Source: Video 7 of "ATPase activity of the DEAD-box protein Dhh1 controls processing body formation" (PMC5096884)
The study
The authors study how the ATP-hydrolysing activity of Dhh1, a protein found in processing bodies (membrane-less RNA-protein granules), relates to these granules in yeast cells, and work with purified components in a test-tube assay.

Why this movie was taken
It is the buffer-only member of a set of addition experiments. There are no cells. Purified Dhh1 tagged with mCherry (red, the only marker) at 6.25 µM was mixed with 0.075 mg/mL polyU RNA and ATP in 20 µL and left 20 min to form droplets. Imaging then began, and after a few frames 1.5 µL of storage buffer was added, the buffer in which the Not1 MIF4G fragment is kept, without that protein. Single-panel wide-field fluorescence, 60x objective; one frame every 10 s, 61 frames (about 10 min). No clock or scale bar is visible in the frames supplied.

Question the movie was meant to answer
What, if anything, happens to the number, size and brightness of pre-formed Dhh1 droplets when storage buffer alone is added?

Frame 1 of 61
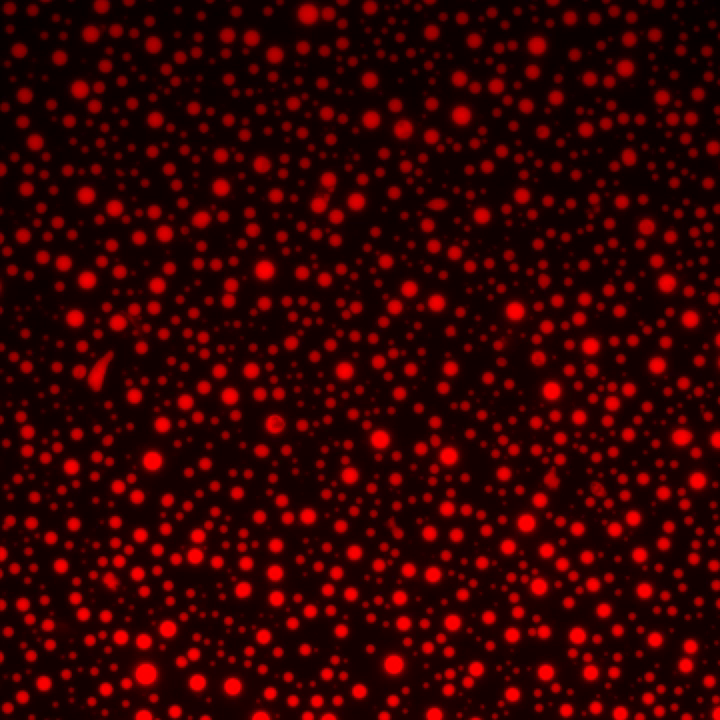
Purified Dhh1 has condensed with polyU RNA and ATP into protein-rich droplets, a minimal model of the P-body. Dhh1's two RecA-like domains clamp RNA when ATP is bound. From other work, these contacts and Dhh1's low-complexity tails favour condensation, while ATP hydrolysis lets the RNA go. Alone, Dhh1 hydrolyses ATP very slowly; the MIF4G domain of Not1 speeds this up and would be expected to favour disassembly. Here only Not1's storage buffer will be added, which tests whether roughly 7% dilution and any change in salt are enough to shift the balance between droplets and dissolved Dhh1.

After about 20 minutes, the mixture is well phase-separated: hundreds of mCherry-Dhh1 droplets stand against a dark surrounding solution, so Dhh1 is strongly concentrated in them. Most are round, as expected for liquid bodies shaped by surface tension, and their wide size range probably reflects growth and past fusions, though no fusion can be judged from one frame. Larger droplets look brighter partly because wide-field imaging sums through their depth, and uneven illumination probably explains the gradient across the field. A few irregular or mottled bodies may be Dhh1 wetting the glass or aggregating. This is the pre-addition baseline.

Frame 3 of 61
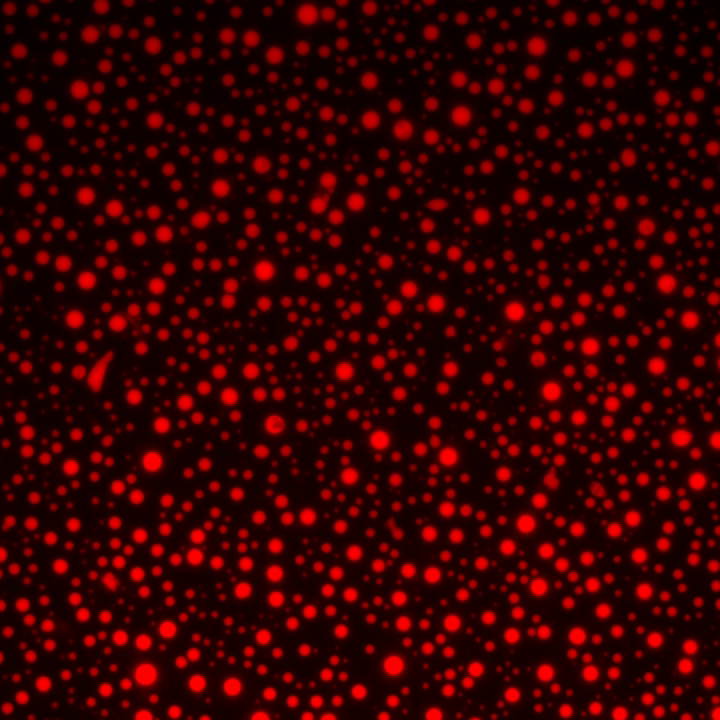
The Dhh1-polyU droplets hold steady over these 20 s: the same droplets keep their places, sizes and mCherry-Dhh1 brightness, and none visibly fuse, appear or dissolve. At this timescale, Dhh1 leaving the droplets is probably balanced by Dhh1 entering them, which fits its very slow unstimulated ATP hydrolysis, although a still image of total mCherry cannot show that exchange.

Even small droplets do not jiggle relative to their neighbours, so most have probably settled and stuck to the glass. That would limit collisions and explain why close neighbours stay separate, so the lack of fusion says little about how fluid they are. The few irregular bodies do not round up, which fits the earlier guess of pinned or aggregated material. No disturbance marks the buffer addition, so this still looks like baseline, and any later loss can be judged against a stable population.

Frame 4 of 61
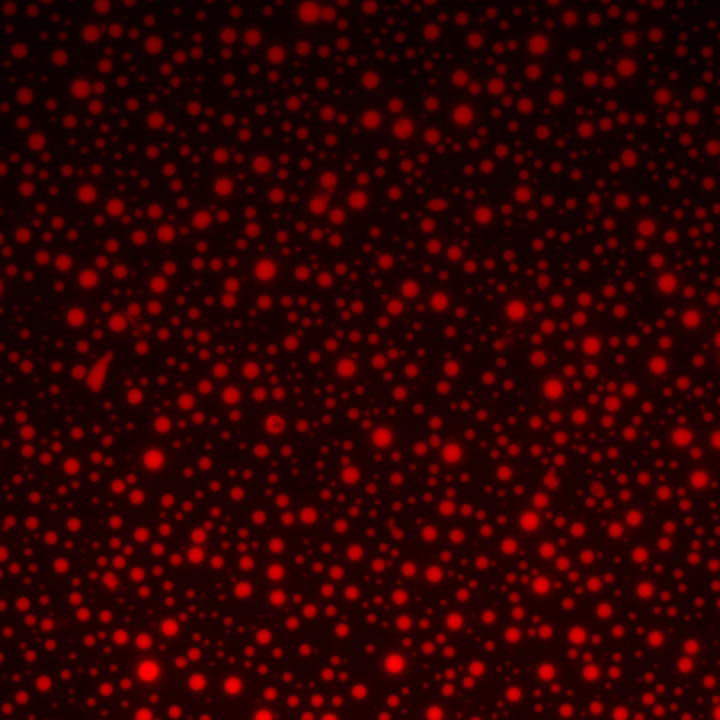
The buffer has probably just been added: a brief flow seems to have swept over the settled Dhh1-polyU droplets. The largest droplets shift slightly, all in roughly the same direction, while small droplets and irregular bodies stay put. This fits shear flow near the glass, where taller droplets reach into faster liquid, and it refines my earlier note: the big droplets are held only loosely.

At the same time the droplets lose about a third of their mCherry-Dhh1 signal, large and small alike, while the solution between them brightens by about a third. Dhh1 is probably leaving as buffer salt weakens its contacts with RNA, thinning the droplets before their outlines respond: larger ones keep their width and only the smallest narrow slightly. Droplet edges stay as sharp as before and the solution brightens instead of dimming, so a focus or lamp change alone does not explain this, although such equal dimming at every size leaves room for an optical contribution. The irregular bodies dim by a similar fraction, and droplet number is essentially unchanged.

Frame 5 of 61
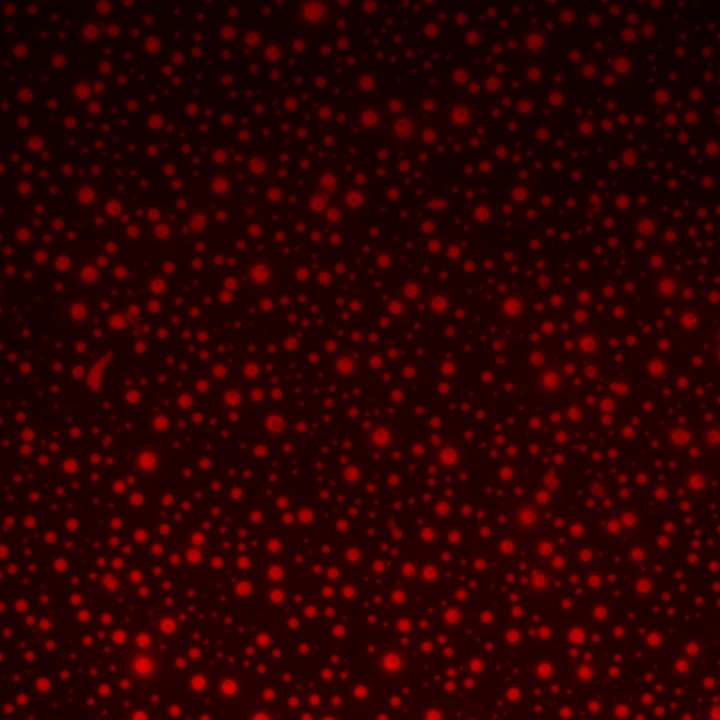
The added buffer is now shrinking the droplets as well as stirring them. Large and small Dhh1-polyU droplets become about 10% narrower within 10 s and lose more mCherry-Dhh1 signal, the smallest most, while the surrounding solution brightens again. Droplet number barely changes, so this is partial release, not wholesale dissolution, and it makes an optical cause less likely. Average dilution of about 7% is a poor explanation, since in related work Dhh1 with polyU and ATP condensed above about 0.2 µM (PMC9156751), far below the amount here. Salt, probably high locally before the buffer mixes in, is more plausible.

About twenty of the larger droplets also develop dark spots inside, some off-centre, while small droplets stay uniform. These are probably vacuoles: solvent may demix inside faster than it can diffuse out, a problem that worsens with droplet size. A focus shift can mimic dark centres and haloes, but explains off-centre spots less well. One irregular body thins toward a crescent, much as the droplets narrow.

Larger droplets shift in differing directions, as in swirling flow. One large droplet takes in a smaller neighbour and another pair touches, so the droplets are liquid.

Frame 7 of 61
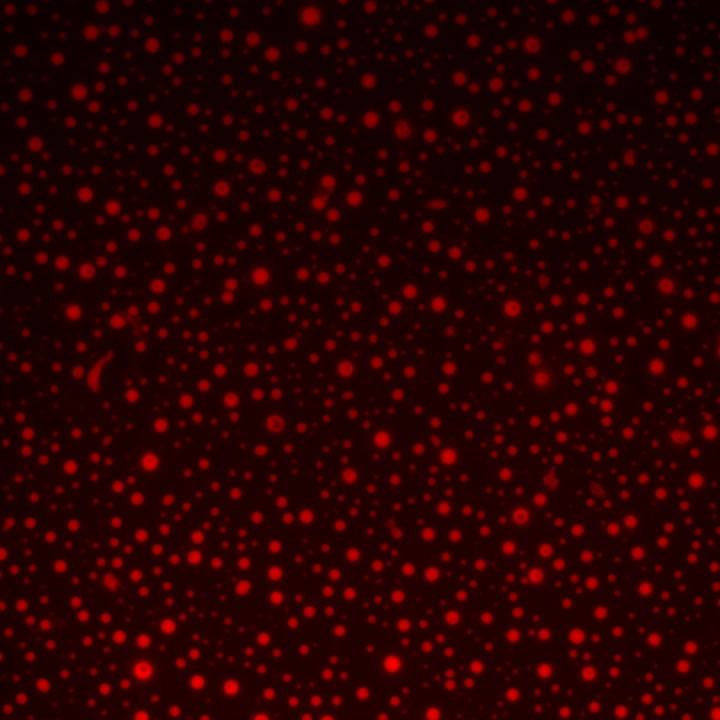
The Dhh1-polyU droplets finish their fast shrinkage while rearranging inside. They narrow by another 6-7% over these 20 s, except the smallest, so most are now almost a fifth narrower than before the buffer came, roughly half the volume if they stay round. The larger ones regain some central mCherry-Dhh1 brightness and the solution begins to darken, so the released Dhh1 is probably mixing into the bulk as the local buffer pulse spreads out.

Dark interior spots turn over within 10-20 s: some large droplets lose theirs and become uniform, while others gain one. If these are vacuoles, solvent pockets probably nucleate, drift to the surface and empty out. Droplets lifting or settling through focus could contribute, since several haloed ones now look sharper.

The droplets are indeed liquid: a touching pair becomes one round droplet within about 10 s, and a large droplet then absorbs a small neighbour. Gentle drift of the loosely held larger droplets probably brings them together. The crescent narrows too but keeps its total signal, so irregular bodies respond much as the droplets do.

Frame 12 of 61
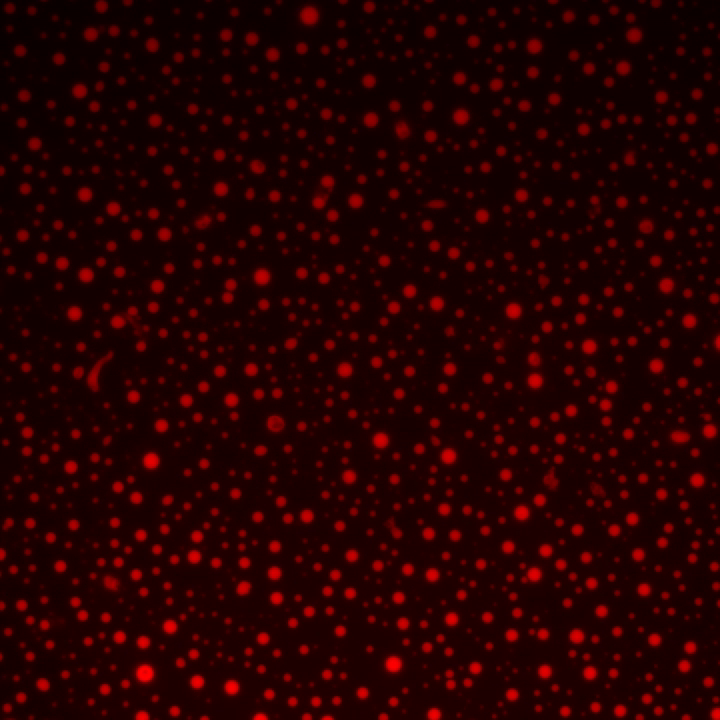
The Dhh1-polyU droplets have nearly finished readjusting to the added buffer and are uniform liquids again. About eighteen dark interior spots fall to one or two over 50 s, while neighbouring small droplets stay equally sharp, which favours real vacuoles over a focus effect. The last to clear are in some of the largest droplets, as expected if trapped solvent must diffuse or drift further to escape. New salt conditions have probably equalised across the droplet boundary, removing the drive for internal demixing.

Shrinkage almost stops, with widths falling only another 1-3% in the larger droplets, and mCherry-Dhh1 brightness recovers by about 7-10%. The surrounding solution keeps darkening, so the burst of released Dhh1 is probably dispersing into the bulk and perhaps partly returning to the droplets. One hazy droplet sharpens, probably by settling onto the glass.

Fluidity shows again: two small droplets fuse, and a close pair of large ones touches, becomes oblong and rounds up within about 20 s. The crescent stops thinning, and the mottled ring-like body looks as it did before the buffer came, so it is probably not a vacuole.

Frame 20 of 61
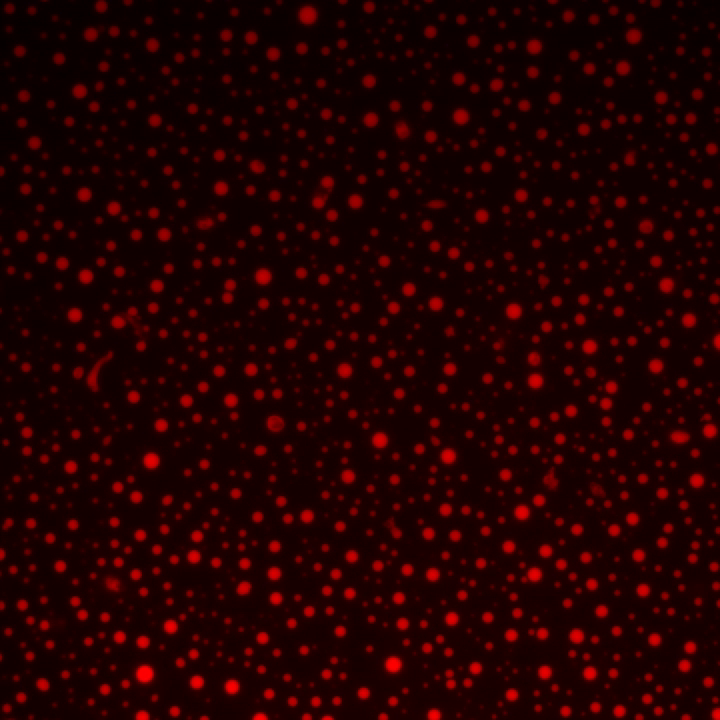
The Dhh1-polyU droplets have reached a smaller, near-steady state: over these 80 s their widths change by about 1% and their mCherry-Dhh1 brightness rises by only a few per cent, and no new dark interiors appear. The solution between them has darkened back to about its level before the buffer, so the pulse of released Dhh1 has mostly dispersed. The droplets do not regrow to match, and about half the Dhh1 signal they held before the buffer is still missing. The mixture nevertheless still holds enough Dhh1 and RNA to keep droplets condensed.

The smallest droplets persist beside large ones, so transfer of Dhh1 from small to large droplets is not detectable here. A pair touching at the start rounds into one droplet within about 10 s, after which the settled droplets hardly move, probably because the flow has died down. A small hazy droplet comes briefly into view and leaves, so some droplets are still suspended above the glass.

The crescent and the mottled ring-like body keep their forms.

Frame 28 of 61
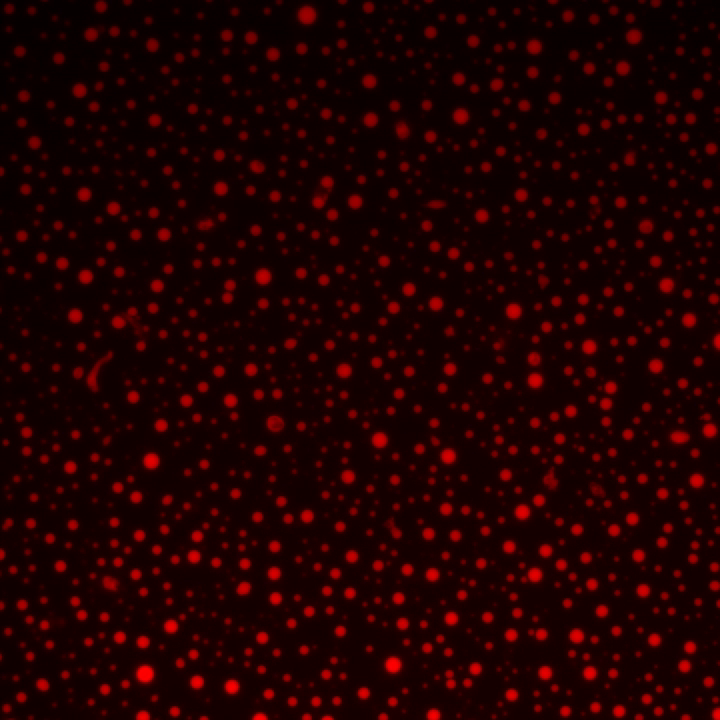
Freely drifting Dhh1-polyU droplets now come down and fuse with settled ones, about 4 min after the apparent buffer addition. Three such events occur late in this interval: one newcomer becomes a bump on a large droplet and is absorbed, another touches a small droplet and the two become a single larger one, and a third drifts in out of focus, joins a droplet and disappears into it. Each merges within about 10-20 s, so the droplets are still liquid. Close neighbours that have both settled stay separate, probably because they are pinned and rarely touch.

The rest of the population is close to steady. Most droplets narrow by about 1% and the smallest dim by about 3%, while the solution falls slightly below its starting brightness. There is no delayed dissolution, which fits Dhh1 hydrolysing ATP too slowly by itself, about 0.001 per second (PMC9156751), to release much RNA quickly, although ATP turnover is not measured here.

The ring-like body and crescent keep their forms, as expected of glass-bound or aggregated material.

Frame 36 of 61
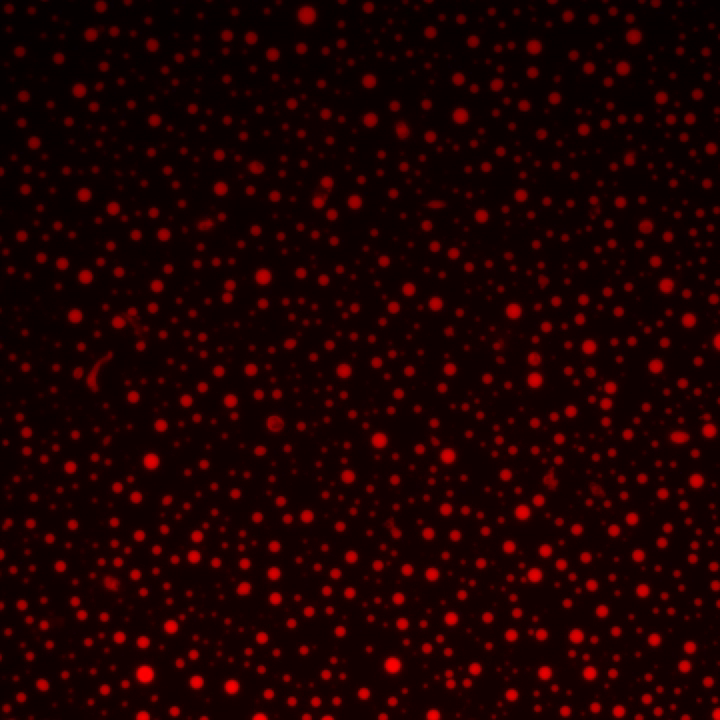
The Dhh1-polyU droplets remain condensed and fluid more than 5 min after the apparent buffer addition. A small droplet lands against another small one and the two become one round, brighter droplet within about 10 s; a tiny one similarly vanishes into a large droplet, and another newcomer simply settles on the glass. Suspended droplets therefore still feed the settled layer, and contact is what limits fusion.

A very slow loss is also detectable. The smallest droplets dim by about 4% over these 80 s and larger ones narrow by about 1%, while the solution darkens a little more. Loss from the smallest first is expected from their high surface-to-volume ratio. The large droplets do not grow, so transfer from small to large is not evident, and bleaching alone would not narrow them.

An oblong body about as bright as the droplets keeps its shape, whereas the fusing pairs round up quickly. It is probably pinned to the glass or stiffer than its neighbours. The crescent and ring-like body are likewise unchanged, which supports stalled, glass-bound material.

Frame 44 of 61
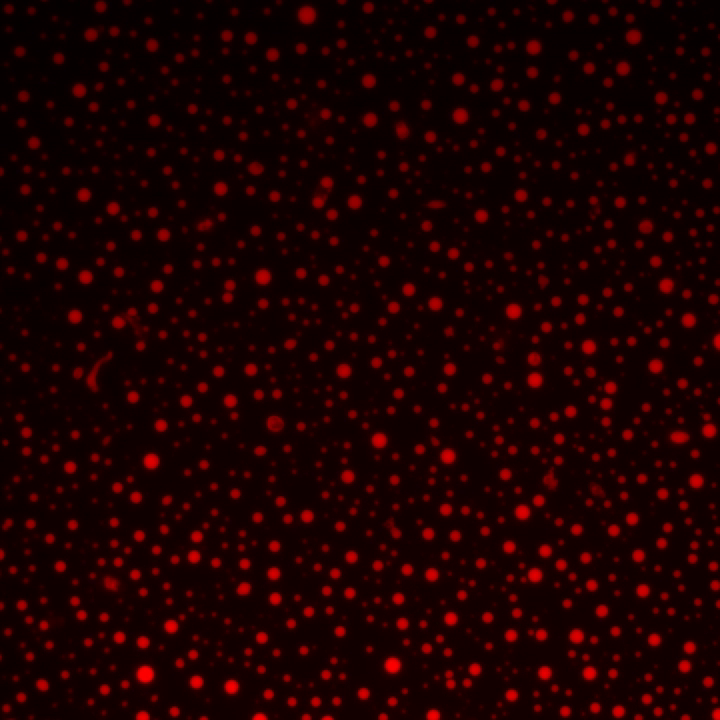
The Dhh1-polyU droplets stay nearly steady, almost 7 min after the apparent buffer addition, with slow shrinkage continuing. Small droplets have the most surface for their volume and should reveal Dhh1 loss first, and they do: the smallest dim by about 5% over these 80 s, mid-sized ones by 2%, and the largest by about 1%, while most narrow by about 1%. The solution is darkening too, so this is not a build-up of released Dhh1 between the droplets. Dhh1 may be passing slowly into the bulk, with some bleaching added. Almost all small droplets nevertheless persist, so this is not rapid disassembly.

A small droplet settles onto the glass as a newcomer, and elsewhere another joins a small settled droplet and merges into one within about 10 s. The material is therefore still liquid. A small droplet lying against a large one stays separate, which now points to pinning or a narrow gap more than to general stiffening. The oblong body, crescent and ring-like body hold their shapes.

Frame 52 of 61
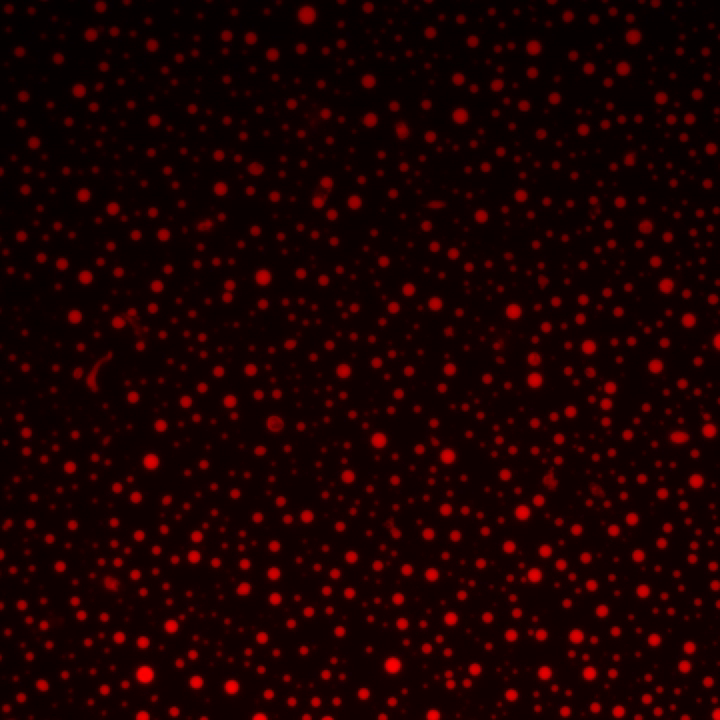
The Dhh1-polyU droplets remain nearly steady, now about 8 min after the apparent buffer addition, and I find no fusion or landing in these 80 s. Fewer suspended droplets are probably left to come down. The slow loss continues: the smallest droplets dim by about 5%, the largest hardly at all, and most narrow by about 1.5%. Enough Dhh1 probably remains clamped on RNA to hold nearly all droplets together, but the population is drifting, not at a strict equilibrium.

General stiffening is unlikely to explain the quiet, because fusing droplets rounded up within about 10 s only a minute or two before this interval. It also agrees with related work, in which Dhh1-polyU droplets kept a mobile fraction near 90% over 100 min (PMC9156751). The small droplet beside the large one, the oblong body, the crescent and the ring-like body keep their shapes, so these are better explained by pinning to the glass or by locally aggregated material.

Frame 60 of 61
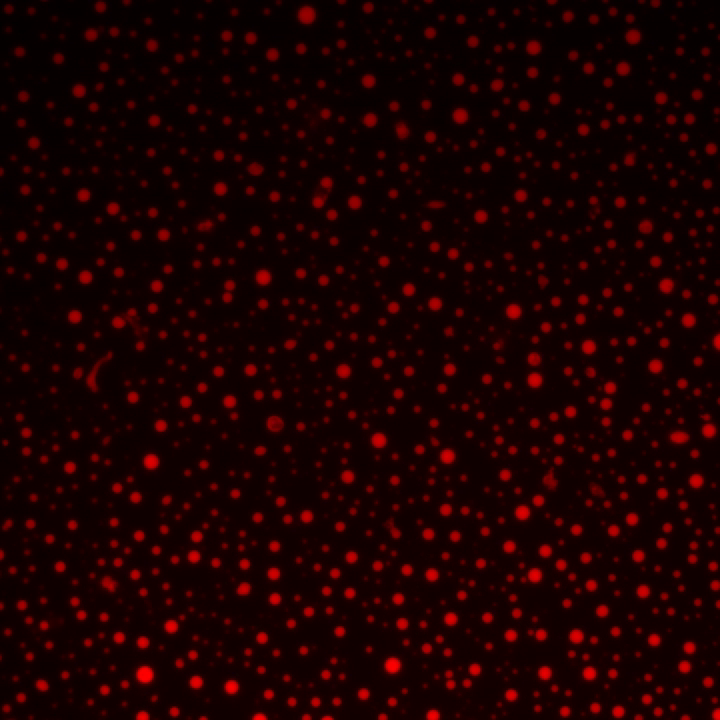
The Dhh1-polyU droplets are still present, and still meeting, more than 9 min after the apparent buffer addition. A small suspended droplet drifts hazily through focus over about 40 s, and a small settled droplet in its path then becomes suddenly larger and brighter, probably because the two fused. The slow loss also continues: over these 80 s the smallest droplets dim by about 6%, the larger ones by about 1%, and most narrow by just over 1%. Since the fast response ended the smallest have lost about a fifth of their signal and most droplets about 7% of their width.

Storage buffer therefore caused a quick partial loss, vacuole-like interiors that cleared, and then only slow shrinkage without disassembly. If droplets given MIF4G dissolve under matched conditions, buffer would explain only part of it; Not1 stimulating Dhh1's ATPase would be a likely cause of the rest, though this movie does not test that.

One hazy irregular body near the lower edge of the droplet field shifts its lobes back and forth, probably because it is only loosely tethered to the glass. The ring-like body and crescent keep their forms.

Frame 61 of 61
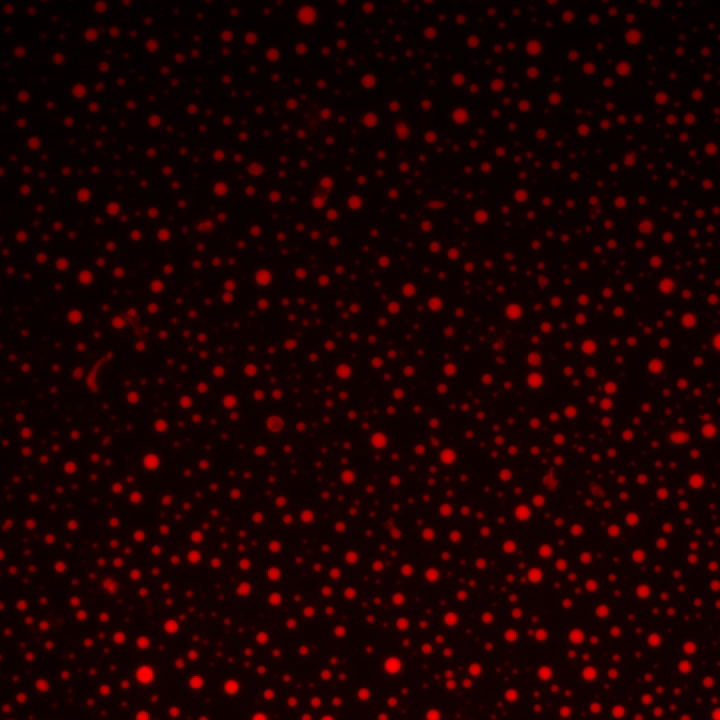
The Dhh1-polyU droplets did not visibly change in this last 10 s: none fuses, dissolves or appears, and large and small ones alike keep their size and mCherry-Dhh1 brightness. The crescent and ring-like body also hold their shapes. Only the hazy irregular body shifts its lobes slightly again, which fits the loose tethering suggested earlier rather than growth or loss.

So close to the previous frame, this cannot show the slow loss, which needs a minute or more to detect. Set against the start, droplet number is nearly preserved, but most droplets are about a quarter narrower and roughly a third dimmer at their centres, with most of that lost within 40 s of the buffer arriving. Dhh1's contacts with RNA, probably kept by its slow unstimulated ATP hydrolysis, survive the buffer in the remaining material. For MIF4G addition this makes a baseline with a sizeable early step: only loss beyond it can be credited to the protein.

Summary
Dhh1 binds RNA when it carries ATP, and from other work these contacts, with its low-complexity tails, favour condensation, while ATP hydrolysis releases RNA. Here mCherry-Dhh1, polyU and ATP had already formed about a thousand mostly round droplets, essentially unchanged from 0 to 20 s. At about 30 s the larger, loosely held droplets shifted together, probably as buffer arrived, and all lost about a third of their signal while the solution brightened. By 60 s most were almost a fifth narrower and total droplet signal had about halved. Many larger ones showed dark interiors from 40 s, probably solvent-filled vacuoles, nearly all cleared by 110 s. The solution returned to its starting brightness by about 190 s. After that, loss was slow: to 600 s most droplets narrowed by about 7% and the smallest dimmed by about a fifth. Droplets fused about six times between 30 and 120 s and again from about 250 to 570 s, rounding within 10-20 s, so they stayed liquid. Slow unstimulated hydrolysis probably leaves enough RNA contacts to hold them together, though ATP turnover was not measured.

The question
Storage buffer alone does not dissolve the droplets, but it is not inert. Number is nearly preserved, with about 5% fewer detected at the end, through mergers and fading of the faintest (frames 1, 20 and 61). Size and brightness both step down within about 40 s (frames 3 to 7), brightness recovers slightly, and both then decline slowly. Covered area falls from about 34% to 19%, then to 16%. Narrowing with sharp edges and a brief rise in the solution argue against focus or bleaching alone; bleaching may add to the late dimming. Average dilution of 7% is too small to explain the step easily, so local salt is likelier. In the companion MIF4G movie covered area falls from about 30% to 1% within about 30 s, and with RNase, given in the same buffer, it falls to about 1% over minutes. Buffer could account for part of the first drop there, but not the near-complete loss. The addition time is inferred from the flow.

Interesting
1. About twenty larger droplets briefly develop dark interiors (frames 5 to 7) that clear by frame 12, just as the droplets shrink. Changed salt may make solvent demix inside faster than it can escape. I am moderately confident, since focus changes can mimic this. Confocal stacks, with matched-salt buffer and labelled RNA, would test it.

2. The early loss does not reverse when the solution returns to its starting brightness. Either the final salt sets a lower amount of condensed Dhh1, or released Dhh1 and RNA mix into the bulk and fail to return. The step is clear, the cause a guess. Confocal measurement of both phases after adding buffers of graded salt would separate these. The crescent thins by a similar fraction (frames 3 to 7), so irregular material is not obviously special.

3. Suspended droplets keep landing and fusing late (frames 26, 35, 41 and 58), while settled neighbours and the oblong body never merge or round up. Pinning to the glass explains this better than general stiffening. Passivated glass, or forcing contacts with optical tweezers, would test it.

